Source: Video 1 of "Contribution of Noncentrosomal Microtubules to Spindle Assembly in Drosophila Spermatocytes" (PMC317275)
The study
The authors film living Drosophila primary spermatocytes by time-lapse confocal microscopy as they approach and go through meiosis I. They compare control cells with asp mutant cells and colcemid-treated cells, and ask how centrosomes and microtubules take part in building the spindle.

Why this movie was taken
It is part of the basic description of untreated cells. Earlier electron microscopy had described centriole positions at separate stages, but not in living cells. From the caption and the matching figure, this is a wild-type primary spermatocyte expressing GFP-PACT, which marks centrioles, and His2AvD-GFP, which marks chromosomes. Both markers carry GFP, so they appear together in one greyscale panel and must be told apart by shape and position. Microtubules and the plasma membrane are not labelled. The frames have no printed clock or scale bar; the frame interval and scale of this movie are not stated.

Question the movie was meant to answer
Where are the centrioles relative to the nucleus and the cell edge before meiosis I, does their position change over time, and what does the chromatin look like meanwhile?

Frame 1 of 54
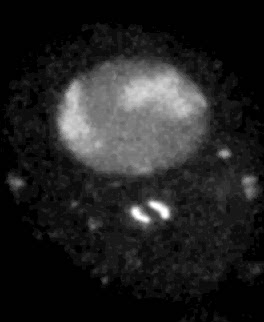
This is a primary spermatocyte preparing for meiosis I, a large cell that normally carries two pairs of centrioles, duplicated long before division. The pairs must eventually separate and organise the two asters of the spindle, while the homologous chromosomes condense as bivalents. Earlier electron microscopy placed spermatocyte centrioles at the plasma membrane during the growth phase. The movie asks whether and when they move relative to nucleus and cell edge.

The cell has not entered division. Its nucleus is still a smoothly bounded compartment filled with diffuse His2AvD, so the envelope is probably still a working barrier. Chromatin is gathered in two large, loose masses against the nuclear periphery, with a possible small third patch on the side facing the centrioles. This fits the chromosome territories known from late G2 or early prophase, before compact bivalents form.

GFP-PACT marks two short, bright rods lying side by side in the cytoplasm, not yet separated. Each is slightly bent, so each may be one V-shaped centriole pair, though the arms are not resolved. They appear nearer the nucleus than the cell edge below them, but with no membrane marker and an unknown focal depth, they could still sit under the membrane above or below the nucleus's plane. The dimmer cytoplasmic spots are unidentified.

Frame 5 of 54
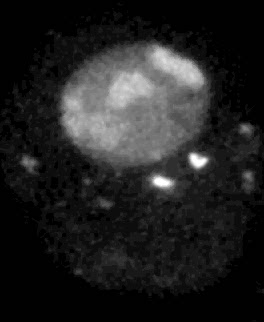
The two centriole pairs have begun to separate and close in on the nucleus. The gap between them has roughly doubled, while each pair has lost more than half of its distance to the nuclear rim. They approach almost abreast, the leading pair only slightly ahead. The cell and nucleus shift slightly too, but both pairs gain on the nucleus, so this is not only drift. The leading pair now shows two arms in a V, supporting the reading of each rod as one centriole pair. The changes in rod shape are probably the pairs tilting.

In other work on these spermatocytes, centrosomes depleted of dynein still separate but fail to move from the cell cortex to the nuclear envelope (PMC6713755). Approach and separation may therefore be two processes running together here, with dynein pulling on astral microtubules to draw the pairs in; neither is labelled.

The large chromatin mass away from the centrioles has resolved into two, giving three major territories, as expected for the XY, second and third bivalents. Real separation or nuclear rotation could both do this. The chromatin remains loose and the nuclear boundary smooth, so the centrioles are moving before obvious compaction. The small patch at the rim persists; it might be the tiny fourth bivalent, although in other work that one usually shares the XY territory at this stage (PMC9359577).

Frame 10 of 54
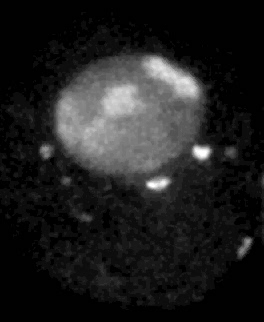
The two centriole pairs have both arrived at the nuclear surface and then pause there, still close together on one side of the nucleus. They cover the rest of the approach in the first part of this interval, and the gap between them widens by about a third at the same time, to roughly 40° around the nucleus. In the second part the gap stops growing: both pairs edge the same way around the rim, by less than 10°, which does nothing to part them. Over the whole interval the leading pair makes the larger net advance along the envelope.

The trailing pair briefly shrinks to a compact spot, then reappears as a bent rod tilted the other way, so it is probably rolling as it reaches the envelope. Forces on astral microtubules, perhaps from nuclear-envelope dynein, could account for both the capture at the surface and the turning.

The three main chromatin territories persist, and the rim mass hardly changes its length or position while both pairs shift, so the nucleus is not simply carrying them round. The nuclear boundary remains smooth, so the pairs are in place on the envelope well before any visible breakdown.

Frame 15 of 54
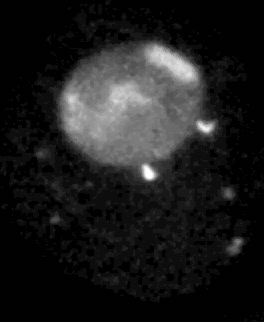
The two centriole pairs leave their pause and travel around the nucleus in opposite directions, so each aster is probably moving toward its own future spindle pole. The trailing pair moves away first, in one quick step at the start, and then nearly holds its place, while the leading pair slides steadily; each covers about 10°. The gap between them grows by about another third, to roughly 60° around the nucleus. The nucleus drifts too, but that cannot widen the gap between them.

The trailing pair quickly swings from lying along the envelope to pointing one end at it, now touching the rim, then holds that pose, while the leading pair shows a clear V with one arm toward the rim. Dynein anchored in the envelope could keep both pairs at the surface as they slide, while motors or microtubule growth between the asters could push them apart; none of these is labelled.

The chromatin shows no convincing compaction: the rim mass remains a broad bar and the central mass looks fainter and more irregular, perhaps from a change of focus. His2AvD still fills a well-bounded nucleus.

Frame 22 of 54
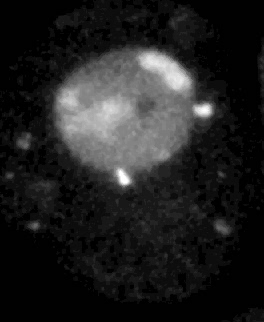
The two centriole pairs keep sliding apart around the nucleus and are now about 90° from each other, up from roughly 60°, so they are halfway to opposite positions. Both contribute about equally: the leading pair advances throughout, and the trailing pair moves mainly in the second half. The rim chromatin mass and small patch barely change their angular positions, so the pairs are moving over the envelope rather than being carried by a rotating nucleus.

The leading pair's open V closes into a compact rod aimed at the nucleus, probably by tilting. Both pairs now point one end at the envelope, consistent with a continuing microtubule link between asters and nucleus, though none is labelled.

A His2AvD-poor spot has become clear beside the central mass and persists, probably the nucleolus coming into focus. The central and far-side territories blur together, while the rim mass curves along the envelope; there is still no clear compaction, and the nucleus remains sharply bounded.

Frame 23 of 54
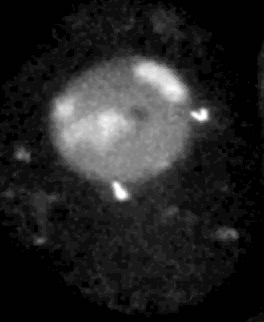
The two centriole pairs keep separating at an unchanged pace over this single interval, reaching a little under 100° apart. Nucleus, chromatin and both pairs shift together, mostly by drift of the whole cell or the field, but the gap between the pairs still widens by about 7%, which shared drift cannot do. The step equals the average of the preceding interval, and the leading pair supplies most of it by sliding about 5° along the envelope; the trailing pair keeps its place on the rim. So small a step in one frame is meaningful mainly because it continues a trend.

The leading pair also changes its pose: its compact rod reopens into a V with one arm pointing at the envelope. This quick return supports the earlier view that the rod was the same centriole pair seen edge-on, not two centrioles closing together. The pair is probably pivoting while tethered near the nucleus by unlabelled astral microtubules.

The central and far-side chromatin look a little more distinct, and the probable nucleolus persists. A small focus change could explain this; the rim mass shows no compaction, and His2AvD still fills a sharply bounded nucleus.

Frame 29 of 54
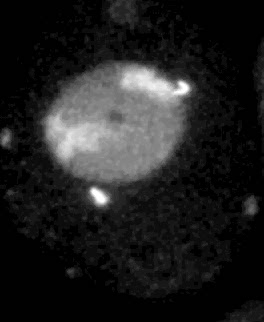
The two centriole pairs continue their separation and are now roughly 130° apart around the nucleus, up from a little under 100°, so their asters are probably well on the way to becoming opposing spindle poles. The trailing pair makes a short early move and then largely holds, while the leading pair slides steadily until its inner arm meets the nuclear rim beside the bar-shaped chromatin mass. That overlap is in projection and does not show contact with chromatin.

The rim and far-side chromatin shift slightly in the leading pair's direction, so modest nuclear rotation may contribute, but it cannot explain the trailing pair moving the other way. The trailing pair now stands slightly off the rim, still pointing one end inward; its link to the nucleus need not be tight, and microtubules could span the gap.

Central chromatin now lies closer to the far-side mass, perhaps through nuclear rolling or focus change. Territories remain loose and the nucleus sharply bounded, so separation is mostly done before obvious condensation or envelope breakdown.

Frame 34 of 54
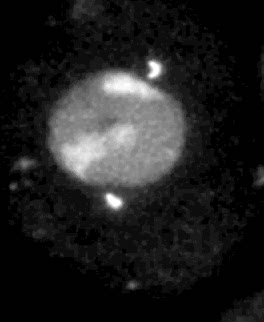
The two centriole pairs reach about 150° apart, up from about 130°, so their asters are approaching opposite sides of the nucleus. Much of the leading pair's apparent advance, about 30°, is shared rotation: both main chromatin regions turn the same way by roughly 20°, and cytoplasmic spots out toward the cell edge circle with them, so the cell or its contents are probably rolling. The trailing pair turns less, so measured against the chromatin both pairs still move apart, by a modest amount each.

The leading pair swings off the rim and now stands clear of the bar-shaped chromatin, which supports reading their earlier overlap as projection. Unlabelled astral microtubules could still link both pairs to the envelope across the gaps.

The central chromatin reappears as a distinct lobe while the probable nucleolus fades, perhaps from rolling through the focal plane. The rim mass looks slightly slimmer, which is weak evidence for compaction; His2AvD still fills a sharply bounded nucleus.

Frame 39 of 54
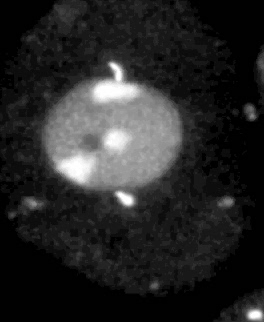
The chromosomes are now condensing, while the two centriole pairs come close to opposite sides of the nucleus. The clearest change is in the far-side mass, which loses more than a quarter of its area and tightens into a sharp-edged wedge; the rim mass shortens slightly and thickens into a bar. The central lobe parts from the far-side mass in one step and then shows as a rounded, brightening body beside the probable nucleolus. That body does not get smaller, so it may be partly rolling into focus. The whole cell also brightens in a single step, which is more likely a change in imaging than in the chromatin. Even so, the shrinking of the far-side mass makes this the first convincing compaction toward bivalents. His2AvD still fills a smooth-edged nucleus, so the envelope probably remains closed.

The centriole pairs reach about 165° apart, up from about 150°. Chromatin and cytoplasmic spots keep turning together, by roughly 10–25°. The trailing pair mostly rides this rotation, while the leading pair outruns the chromatin by about 15°, so it supplies most of the new separation. Its curved profile unfolds into a longer hook, one arm aimed at the rim, probably by tilting; astral microtubules could be holding it there. Separation therefore largely precedes compaction, then overlaps with it.

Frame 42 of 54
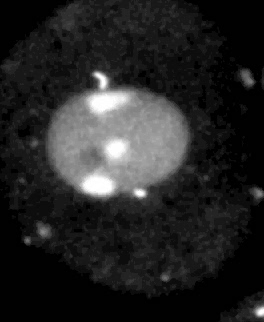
The two centriole pairs stay almost opposite, about 165–170° apart, while the bivalents keep condensing. Both pairs, the chromatin and the cytoplasmic spots near the cell edge all turn the same way, mostly by about 10–20°, so the whole cell or its contents are probably rolling. The leading pair exceeds the trailing pair by only a few degrees, so separation has nearly stopped and the future spindle axis turns with the nucleus. The straight-line distance between the pairs now shortens slightly, perhaps because the axis is tilting or because the nucleus between them is getting smaller in outline.

The far-side chromatin progressively rounds from a wedge into a smooth oval, and the rim mass gathers into a thick end with a fainter tail; both cover less area than before. The central body brightens and rounds without shrinking. This strengthens the case for compaction, although rolling also changes their profiles. The probable nucleolus becomes fainter and more diffuse, perhaps by early disassembly or loss of focus.

The trailing pair closes its gap to the rim as its rod shortens to a spot, probably tilting toward or away from the viewer; the leading pair keeps one arm aimed at the envelope. His2AvD remains confined to the nucleus, with no sign of envelope breakdown.

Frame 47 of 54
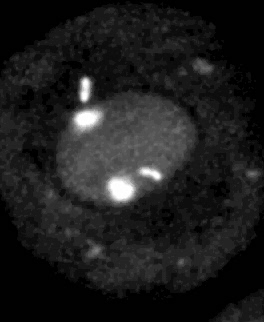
The nuclear envelope is probably becoming permeable, marking the start of prometaphase I. Nucleoplasmic His2AvD changes little at first, then drops to roughly half in the last step, while bivalents and centrioles stay bright, so simple dimming or bleaching is unlikely. Unbound histone has probably begun to leak into the much larger cytoplasm, although the cytoplasm has barely brightened yet and a focus shift in the same step may exaggerate the fall. An oval nuclear territory remains: in other work, Drosophila spermatocytes keep membrane layers around the former nucleus throughout division (PMC4042853).

The centriole pairs stay roughly opposite, at about 160°, a little less than before, and move closer together as their axis turns. Both fade gradually, then return brightly together as elongated rods, suggesting a focus correction. The nuclear outline flattens beside the trailing pair before the drop, and the pair then lies just inside that side of the nucleus, perhaps in a pocket indented by its aster or simply above or below the nucleus.

The central bivalent approaches the far-side one, then is no longer separate; overlap, clustering or focus loss could explain this. The remaining masses are compact. The probable nucleolus briefly cleared before vanishing, so its earlier fading was at least partly focal.

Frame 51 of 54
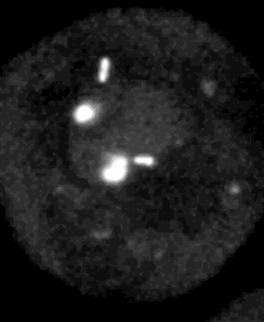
The cell moves further into prometaphase I, and the nucleus loses its role as a separate compartment. Nucleoplasmic His2AvD keeps falling, although it is still about twice the level of the cytoplasm, and the outer cytoplasm now brightens slightly, while chromatin and centrioles stay bright. Loss on one side and gain on the other strengthen the case for leakage through a permeable envelope. The faint remaining territory loses its smooth oval outline and flattens beside the trailing centriole pair, which now sits at its edge. This favours a pocket indented by the aster, although partial collapse would look similar.

The bivalents are also starting to move independently. The centriole axis turns about 15°, in the same sense as most cytoplasmic spots, but the chromatin does not follow. The rim bivalent moves away from the leading pair, and the two visible chromatin bodies come about 20% closer. The far-side body finally becomes two-lobed, with one lobe toward the trailing pair; this could be the hidden central bivalent re-emerging or a bivalent stretched by kinetochore microtubules. Microtubule capture probably drives some of these shifts, though rolling could contribute.

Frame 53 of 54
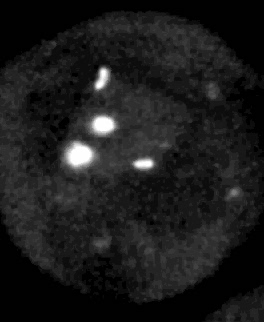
The bivalents now move much more than the centriole pairs, probably because kinetochore microtubules are pulling on them. The far-side bivalent leaves the trailing pair in two large steps, more than doubling the gap between them; this brings it toward the level midway between the poles but also carries it sideways, farther from the line joining them. The rim bivalent starts slowly, then moves inward toward that line. The two bodies come about 40% closer, and the line between them swings from nearly parallel with the centriole axis to roughly 65° across it. Centrioles and cytoplasmic spots shift only slightly, so drift or whole-cell rolling cannot explain this.

The movement has an equatorward component, but both bodies lie to one side of the axis in projection and no metaphase plate has formed. The far-side body's two lobes merge into one large, rounded mass, perhaps two overlapping bivalents or one bivalent that has turned.

A faint, small body also stands out near the edge of the residual territory and shifts inward on the trailing pair's side. It could be the tiny fourth bivalent, though that one is often too dim to see with this histone (PMC6538143). The centriole pairs stay opposite as probable poles, while the residual His2AvD territory becomes fainter.

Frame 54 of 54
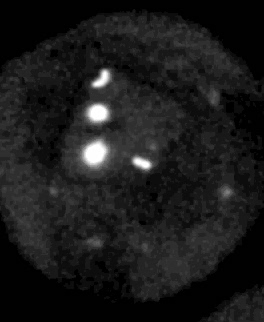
The bivalents keep moving while the poles hold, but in changed directions, so kinetochore microtubules are probably pulling them back and forth rather than carrying them steadily to the middle. The rim bivalent reverses toward the leading centriole pair, closing about a quarter of that gap. The far-side body swings toward the centriole axis and back toward the trailing pair. The two bodies stay equally far apart, but the line joining them returns from roughly 65° to 30° across the axis. The cytoplasmic spots do not follow, so drift is not the cause. Shifting, unstable attachments fit this well: in other work on these cells, rapid saltatory movements accompany the bipolar integration of bivalents before a stable plate forms (PMC6538143). The faint small body, perhaps the fourth bivalent, moves again and now lies close to the trailing pair.

Both centriole pairs stay opposite and only pivot, the leading one bending into a clearer V. The movie ends in prometaphase I, without a metaphase plate: separation was largely complete before condensation became obvious, and bivalents became clearly mobile relative to the poles only after nuclear His2AvD dispersed.

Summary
A spermatocyte builds a bipolar meiosis I spindle by sending two centriole pairs, each probably organising an aster, to opposite sides of the nucleus. No clock is given, so times are frame numbers; every sixth frame repeats the one before, leaving about 45 distinct views. At frame 1, two adjacent pairs lie in the cytoplasm beside a closed nucleus with loose chromatin territories. They close in almost abreast, reach the nuclear surface by about frame 7, pause until frame 10, then slide apart around it: about 60° at frame 15, 90° at 22, 150° at 34 and 165–170° by 39–42. In other work dynein is needed for the approach to the envelope but not for separation itself (PMC6713755); motors are not labelled here. Chromatin compacts gradually: hints by frame 34, convincing by 39, when separation is nearly finished, and still progressing at 42–47. At frame 47, nucleoplasmic His2AvD falls by roughly half in one step while bivalents stay bright, then keeps falling as the outer cytoplasm brightens slightly, so the envelope has probably become permeable. The bivalents then move independently of the poles, first toward mid-spindle level (frame 53) and then partly back (54), probably on kinetochore microtubules. The movie ends in prometaphase I, before a metaphase plate.

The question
The movie answers this partly. It clearly shows that centriole positions change: the pairs start together nearer the nucleus than the visible cell edge (frame 1), reach the nuclear surface (about frame 7) and migrate around it to nearly opposite sides (10–42). It also shows the chromatin sequence: loose peripheral territories during most of the migration, gradual compaction that is obvious by frame 39, and dense, mobile bivalents after nuclear His2AvD disperses (47–54). It does not show centrioles leaving the plasma membrane: in frame 1 they are already inside the cytoplasm in this view, the membrane is unlabelled and depth is unknown. Other live imaging places that departure from the cortex at the start of M phase (PMC6713755), so it may have preceded this movie. Real speeds and durations cannot be given.

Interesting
1. The poles come closer, and this starts before the envelope becomes permeable: the distance between pairs peaks at frame 33, is down by nearly a fifth by frame 46 and by about a third by 54. Loss of a rigid nucleus therefore cannot be the whole cause; the nuclear outline itself shrinks beforehand, and inward forces or axis tilt could contribute. The paper's control movies differ: in Video 5 the poles come about 15% closer before the spindle elongates, while in Video 2 they move apart once tubulin has entered the nucleus. Low to moderate confidence. Test with 3D imaging and tubulin labelling.

2. A faint His2AvD territory outlasts the main leakage, and by frames 47–54 a darker zone separates it from brighter peripheral cytoplasm. Labelled tubulin in control Video 2 shows a similar dark zone beside the spindle, so the exclusion is probably not special to histone; membrane layers and endoplasmic reticulum gathered around the asters could cause it. The pattern is clear, its cause uncertain. Test with membrane markers and inert fluorescent tracers of different sizes.

3. The two centriole pairs do not move in step: the leading pair slides fairly steadily from frame 10, while the trailing pair steps once at 10–11, nearly holds, moves in a burst at 17–24 and slows again. Each aster may be pulled by its own intermittent contacts with the envelope, rather than both being pushed apart together. Low to moderate confidence, since drift and rolling contribute. Test by 3D tracking relative to nuclear landmarks, with dynein inhibition or laser cutting of one aster's microtubules.

